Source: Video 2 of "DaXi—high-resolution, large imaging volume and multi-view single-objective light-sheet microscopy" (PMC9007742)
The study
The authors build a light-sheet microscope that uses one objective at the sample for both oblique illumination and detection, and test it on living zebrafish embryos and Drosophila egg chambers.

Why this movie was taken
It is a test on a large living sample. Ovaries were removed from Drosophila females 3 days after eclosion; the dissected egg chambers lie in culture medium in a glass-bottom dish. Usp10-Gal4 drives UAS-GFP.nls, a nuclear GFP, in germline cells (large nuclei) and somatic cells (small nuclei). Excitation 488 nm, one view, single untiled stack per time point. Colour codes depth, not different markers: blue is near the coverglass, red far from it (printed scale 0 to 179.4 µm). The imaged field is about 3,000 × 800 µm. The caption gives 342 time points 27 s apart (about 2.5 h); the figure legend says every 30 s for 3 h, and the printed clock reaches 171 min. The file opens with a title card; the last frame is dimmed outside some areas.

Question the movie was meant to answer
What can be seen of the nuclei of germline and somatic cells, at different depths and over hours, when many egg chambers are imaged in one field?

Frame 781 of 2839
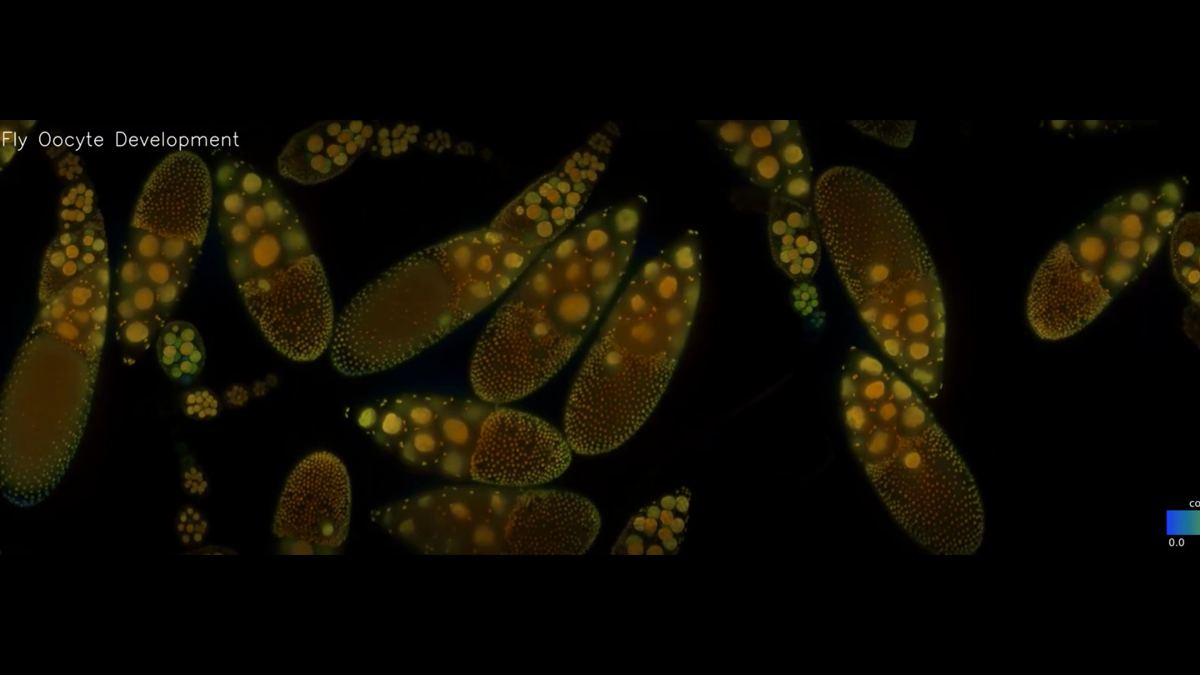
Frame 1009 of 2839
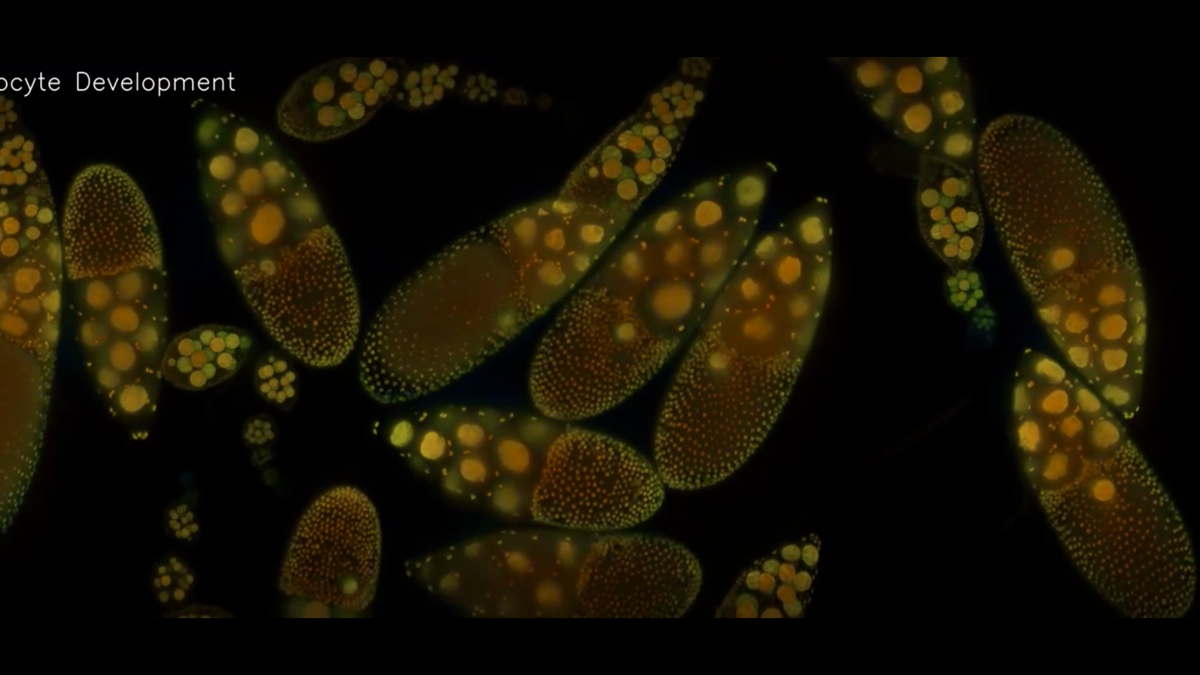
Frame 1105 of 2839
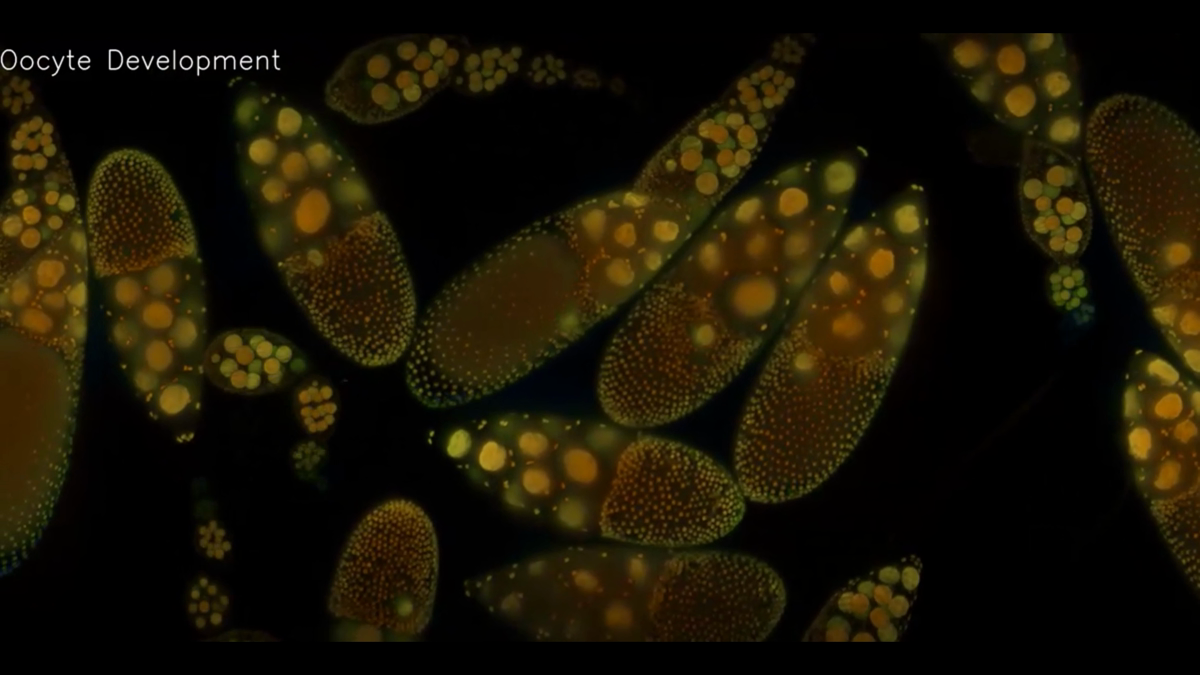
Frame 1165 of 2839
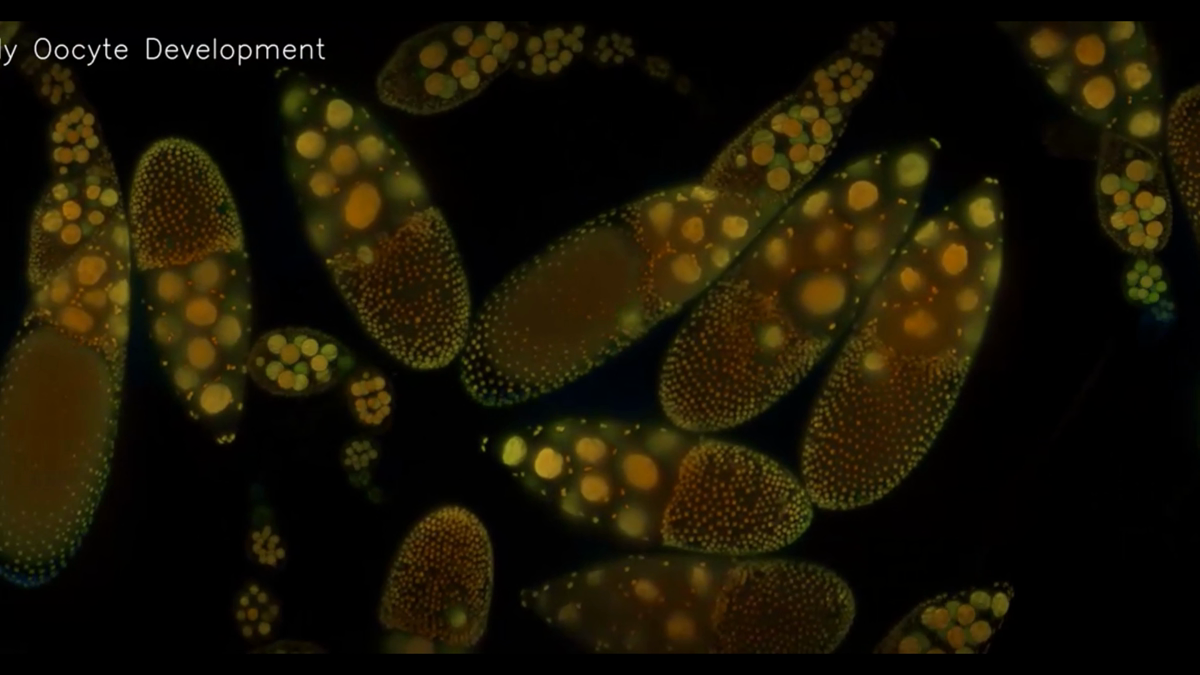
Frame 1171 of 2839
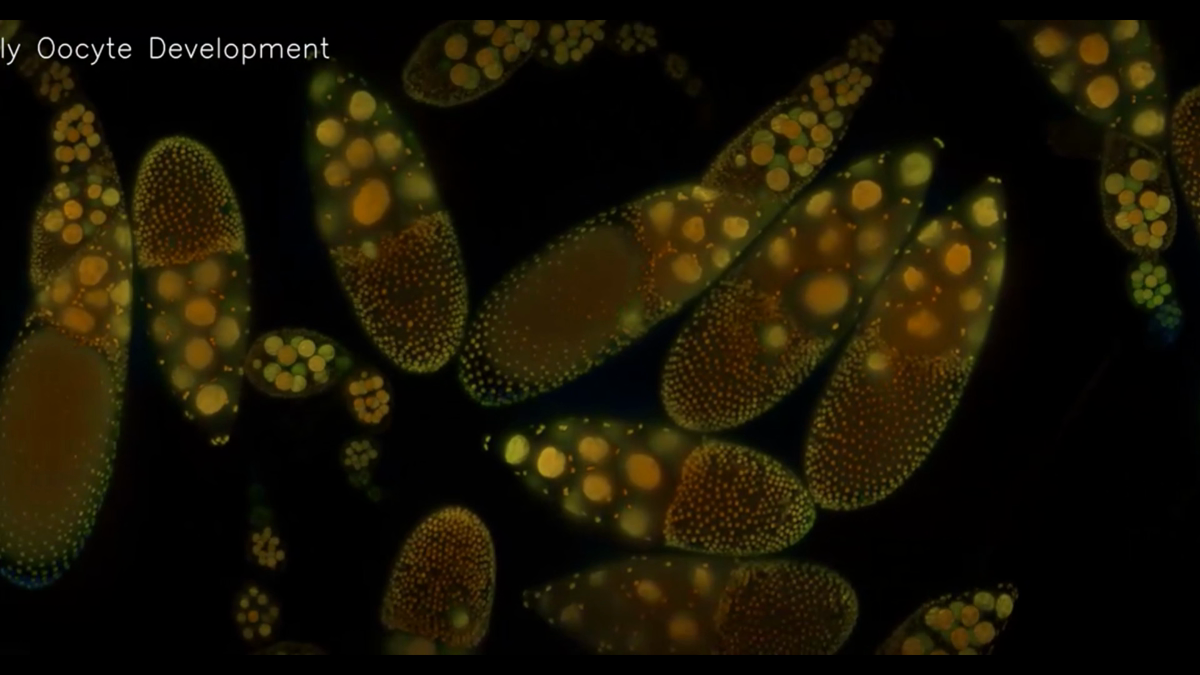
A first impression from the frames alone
Two touching follicles enlarge their oocytes together, then both stall. Both nurse compartments shorten early and both oocytes then hold their proportions, while the neighbouring right-hand chamber of the trio keeps nearly the same oocyte fraction. Two chambers changing and stopping together could reflect matched stage, oocyte swelling in medium, or mechanical limits where the nurse ends press together. The halt before dumping is the unexplained part.

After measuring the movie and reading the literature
Two fly oocytes lengthen fast, then nearly stop
Two fly egg chambers lying side by side lengthen their oocytes quickly while their nurse-cell ends shrink, and about an hour of missing view later they have almost stopped; three nearby chambers also lengthen more slowly with time, but two of those keep widening in area, so the cause is open.

A Drosophila oocyte is fed by fifteen nurse cells that finally empty into it. The first reader saw two touching egg chambers enlarge their oocytes together and then stall.

What cannot be tested comes first. The pair is off camera for about 70 minutes, so the stop was not filmed. The movie is a depth-coded projection, so volumes are unavailable. The lower oocyte is cut by the field edge throughout. There is one pair in one fly movie, with no stage-matched isolated chamber.

The early change is real. I removed pan and zoom using the printed overlay and straightened each chamber. At 20-50 min, 2 of 2 oocytes lengthen by 18-24% per hour and both nurse compartments lose about 17% of projected area per hour. The printed title, a negative control, changed by 0.4-1.7% per hour horizontally; its area control failed. Nurse-to-oocyte transfer is inferred from the opposite changes.

The late near-stop is also seen in 2 of 2. At 140-170 min lengthening is 3.5% per hour in the upper oocyte and 3.7-6.9% in the lower, depending on the run. The lower tip-to-nucleus distance does not change; the upper nucleus-to-posterior slope is first zero and then 11 µm per hour. Nurse areas still fall by 7-10% per hour. Exact arrest is therefore unsettled.

The comparison with the trio was wrong in one respect: the right chamber's oocyte fraction rises from 0.393 to 0.417 by 110 min. Lengthening slows in 3 of 3 trio chambers. Against a dish-wide decline, oocyte area growth clearly slows in only 1 of those 3, whereas it slows in both members of the pair. Trio-middle and trio-right nurse areas grow in several windows, so they are probably at another stage and are poor controls.

My preferred reading is matched stage: both transfer at once and then decline, with contact incidental, about 55%. A contact limit is not excluded, but the ends were already side by side during the fastest change. Swelling, settling and light dose remain possible contributors.

The source paper presents these chambers as an imaging test; Fig. 3c shows one time point, and Table 6 only settings. The nearest paper opened reports gradual enlargement in cultured stage 10B chambers and a plateau after dumping. What is left as new is a near-stop before dumping in one uncontrolled pair, a modest observation without an established cause.

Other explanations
1. Mechanical limit where nurse ends press: about 12%. For: the pair slows most, and its area growth falls while 2 of 3 trio oocytes keep theirs; nurse nuclei crowd. Against: the ends were already side by side when change was fastest; late nurse areas still fall. No stage-matched uncontacted chamber exists; the trio also touch neighbours.
2. Osmotic swelling reaching equilibrium: about 12%. For: rate falls from the start; trio-middle and trio-right expand in both compartments. Against: the pair's nurse areas shrink.
3. Settling, tilt or projection: about 10% as main cause. For: drift is largest in the first 10-20 min; isolated nurse compartment also shortens at 0-20 min (-10.9 %/h). Against: the pair's opposite strains continue at 20-50 min.
4. Zoom artefact: about 1%. Title horizontal control is within a few %/h against 18-24.
5. Other or mixed, including phototoxicity alone: about 10%. Light dose has no control here.

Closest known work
PMC10931788 (opened), nearest: cultured, live stage 10B and 11/12 chambers. Same: oocyte area and share rise in culture (10B share about 18 to 20% over 24 h; 11/12 share 45 to 70%, rising over 1-7 h and then flat). Differs: its 10B oocyte area rises almost linearly; no touching pair; no slowing within 2.5 h; its plateau is linked to the end of dumping. Left as new: one uncontrolled pair that nearly stops with nurse cells still full.
PMC8896832 (passages): dumping at late 10B-11; earlier dynein-driven transport. No stall.
PMC11001887 (passages): oocyte extension and follicle-cell expansion from late 10B with dumping. No stall.
Searches were open-access and title/abstract only, so absence in print is weakly tested.

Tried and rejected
My first version claimed that other chambers share the slowing; a check supports this for length (3 of 3 trio) but for area in only 1 of 3, so it was narrowed. Rejected measurements: automatic lower-chamber tip and posterior and late trio-right posterior (jumps, clipping); trio-left series at 50-80 min (+36 then -69 %/h, flow failure); trio-middle nurse at 80-110 min (+23 axial, -8.6 area); title area control (too thin); first overlay search (no output). The isolated chamber was rejected as matched control: it looks younger and is off camera at about 30-130 min.

